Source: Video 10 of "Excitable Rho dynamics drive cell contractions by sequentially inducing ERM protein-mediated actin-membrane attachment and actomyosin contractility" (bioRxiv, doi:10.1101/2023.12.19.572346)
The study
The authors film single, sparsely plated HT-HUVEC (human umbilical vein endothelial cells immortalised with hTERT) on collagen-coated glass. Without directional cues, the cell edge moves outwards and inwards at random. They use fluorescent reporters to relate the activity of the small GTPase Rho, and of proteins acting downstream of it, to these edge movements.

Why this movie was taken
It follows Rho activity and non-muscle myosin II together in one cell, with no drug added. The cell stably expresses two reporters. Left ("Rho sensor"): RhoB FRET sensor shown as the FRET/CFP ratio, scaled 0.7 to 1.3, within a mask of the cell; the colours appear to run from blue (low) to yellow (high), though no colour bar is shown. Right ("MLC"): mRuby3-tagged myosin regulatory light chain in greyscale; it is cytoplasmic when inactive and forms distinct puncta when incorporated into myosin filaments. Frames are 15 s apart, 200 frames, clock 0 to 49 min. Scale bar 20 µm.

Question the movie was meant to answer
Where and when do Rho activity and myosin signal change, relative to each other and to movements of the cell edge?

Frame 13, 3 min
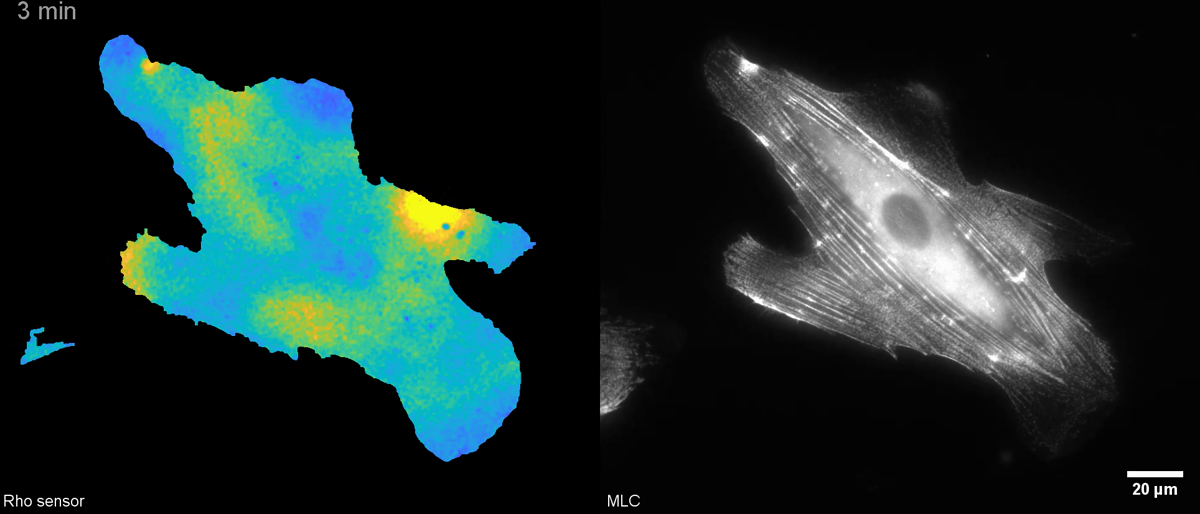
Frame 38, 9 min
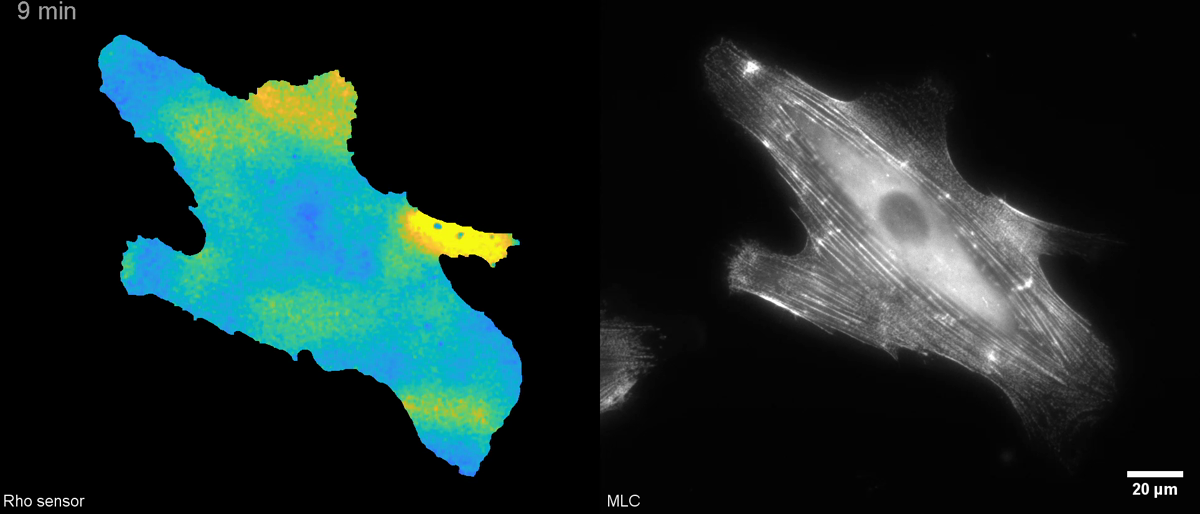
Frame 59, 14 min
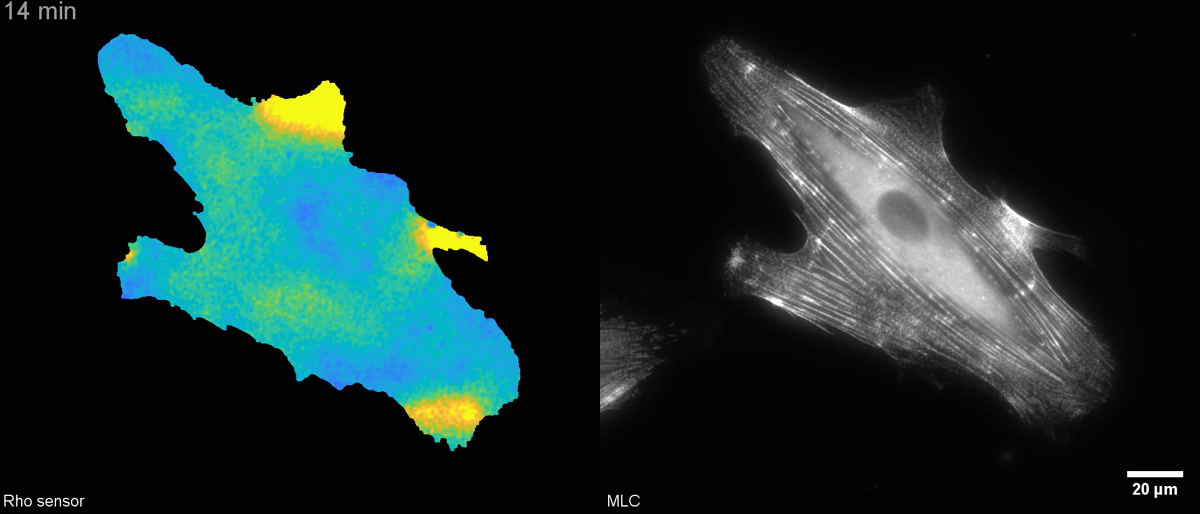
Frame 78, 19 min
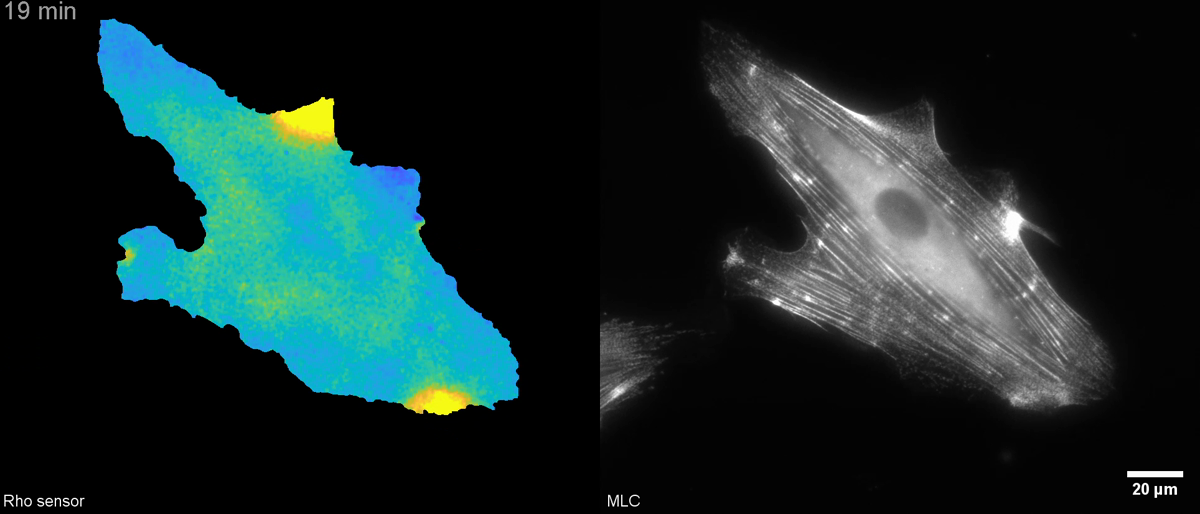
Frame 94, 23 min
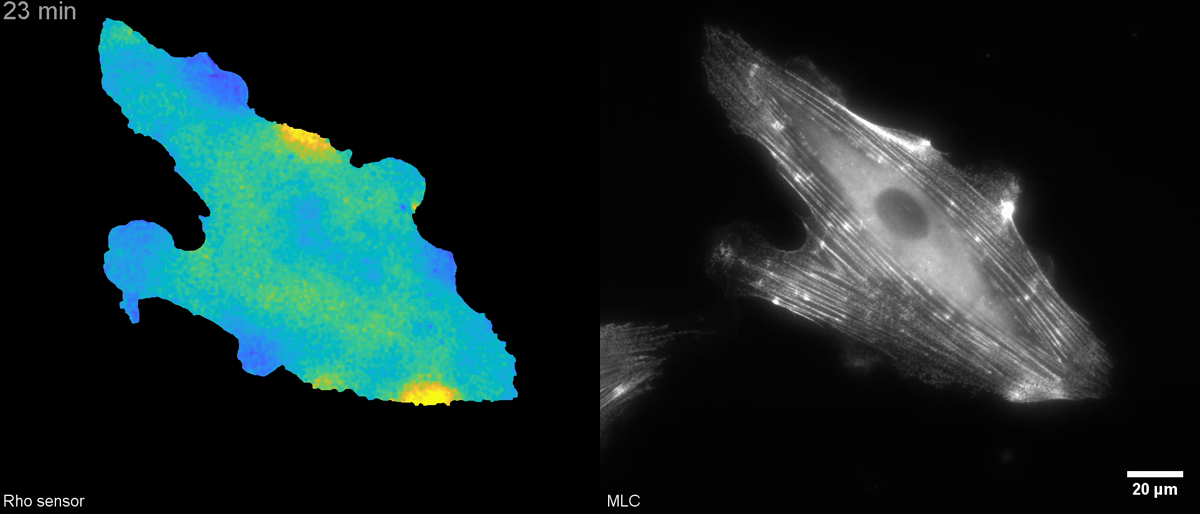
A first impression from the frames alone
The inner side of a Rho zone stays nearly fixed on the substrate while the edge is drawn back to it, so it predicts where retraction stops. Seen: the tail's Rho band forms well behind the low-Rho tip. It holds almost the same position from about 5 to 15 min, with only about 5 µm of inward drift by 23 min, while the tip travels more than 20 µm back to it and then nearly stops. In the upper lobe, the Rho zone has a fairly straight inner border across the lobe's neck. That border also barely moves while the outer edge collapses onto it between 14 and 23 min. The notes describe timing but not this fixed stopping line. Inference: Rho may be set up at a substrate-anchored structure, such as a row of older adhesions or the front of the stress-fibre network. The edge may then recoil only to that line. A Rho zone carried inward by actin flow would be expected to move with the flow.

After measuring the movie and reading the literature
Rho zone's inner border is not fixed
In one cell, two shrinking lobes stop within about 5 µm of where the inner side of their Rho signal first stood, but that border moves 6 to 9 µm inward there and over 10 µm outward in a third lobe, and it does not predict the stopping place in four other cells.

The strongest test went against the claim. If the inner side of a Rho zone marks where retraction will stop, it should do so in other cells. In Videos 4, 7, 8 and 9 it lies within 3 µm of the final edge in 3 of 13 clear-Rho retractions (range -9.4 to +7.7 µm, Spearman 0.07), and a constant guess does better at every threshold and onset tried. In the main movie it does so in 5 of 6 events, but these come from about four lobes of one cell.

Nor is the border fixed. The view does not drift. In the tail, the border's half-maximum is steady at 21 µm for about six minutes as the tip starts to collapse, then moves to 14.6 µm; the tip goes from 52.8 to 22 and later about 17 µm. In the upper lobe it moves from 22.6 to 13.5 µm while the edge goes from 47 to 19 µm. In the side lobe, said to look similar, it moves outward by more than 10 µm until it sits at the neck. So two of three named lobes stop within 5 µm of the early border, and none has a fixed border.

Is Rho anchored while the cytoskeleton flows past? The movie gives no support. Myosin flow falls to 0.05-0.18 µm/min where the upper border sits early, so even a carried zone would look still. In the tail, and late in the upper lobe, the border moves inward at least about as fast as local myosin.

My preferred reading is that these two lobes contract against an older, slow stress-fibre margin. The final edges lie at a myosin cable and just outside earlier stress-fibre tips (2 of 2 lobes, by eye). The myosin half-level in frame 1 forecasts the final edge as well as Rho does (deviation 1.4 vs 1.7 µm), though offset by 4 µm and unstable by onset. Lobe geometry alone also correlates with retraction, in both sets (r about 0.8). Adhesion as the cause is untested: no marker, no perturbation.

The paper's Fig. 4a shows the upper lobe collapsing onto the myosin-rich margin, but its plots follow the moving edge, so border position is not reported. The nearest paper opened, PMC2535565, places the fast/slow flow boundary at adhesions and stress-fibre ends. What remains new is one cell's Rho zone ending near such a margin.

Verdict: partly seen in one cell, overstated, and not a general rule on this evidence.

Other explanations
1. Rho zone anchored to a fixed structure that sets the stop (first reader), about 8%. For: 5 of 6 main events within 3 µm; border fairly steady early in two lobes. Against: drift of 6-9 µm inward in two lobes, over 10 µm outward in the third; edge passes 3-4 µm inside the early border; no prediction in four other movies.
2. Geometry only (lobe neck, lobe size), about 22%. For: a Rho-blind prediction from the opened mask correlates with retraction, r 0.81-0.88 main and 0.77-0.81 other; the 8 µm disc beats Rho in other movies (mean deviation 3.5 vs 5.3 µm); the side lobe ends at its neck. Against: larger discs do worse there (6.2-6.6 µm), pooled it is no better than Rho (5.0-7.2 vs 4.2), and in the main movie Rho is tighter (1.7 vs 2.5-3.2 µm).
3. Rho zone carried by actomyosin flow, about 10%. For: tail border moves inward throughout at similar speed. Against: upper border outruns local myosin late; side-lobe border moves outward. The first reader's dismissal of this rival fails, since the border sits where flow is slow.
4. Drift, clipping or display artefact, about 5%: drift excluded; 1.12 contours below the clip give the same courses.

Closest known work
Nearest: PMC2535565 (passages opened). The boundary between fast lamellipodial and slow lamellar actin flow lies at focal adhesions/stress-fibre ends. Same: flow drops at a stress-fibre-linked margin. Differs: spreading cells, no Rho sensor; new adhesions not correlated with retraction phase. Left as new: only that, in one cell, a Rho zone's inner side lies near such a margin during retraction.
PMC4766498 (opened): RhoA returns at stalling and stays on in retraction; radial stress fibres re-form about 10 µm behind the edge. Same: broad Rho activity with an inner stress-fibre array. Differs: drug/PDGF-driven; final edge not predicted.
PMC5477492 (opened): local optogenetic RhoA draws myosin toward the active zone. Same: Rho zone as contraction sink. Differs: zone imposed, no edge stop.
PMC8942371 (opened, little beyond abstract returned): high RhoA precedes retractions and Rac1 peaks restrict them. Differs: timing, not position.
PMC7710677 (not opened, abstract): Rho contraction pulses amplified by GEF-H1.

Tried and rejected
- 61 automatic retraction candidates, 19 with clear Rho at 20% retraction. Main: mean deviation 1.7 µm vs 4.4 constant. Other: 5.3 vs 4.2. Pooled 19: Rho 4.2 vs 4.6, permutation p 0.008, driven by the main movie.
- Onset 10, 20, 35% and thresholds half, 1.08, 1.12, 1.16: other movies never beat a constant. Main beats it at 20-35%, narrowly for 1.08 (3.0 vs 3.1), n 3-6. At 10% only 3 main events: foresight hardly testable.
- Events 2/10 and 3/9 share lobes, so p values overstate n.
- Events 1, 8 and 15 had badly placed axes and were excluded; the first side-lobe axis missed the strip and was redone.
- Some scored retractions still moved in their last 3 min, so final edge is approximate.
- Not done: drugged movies, Video 10's unmeasured partial retractions after 43 min.

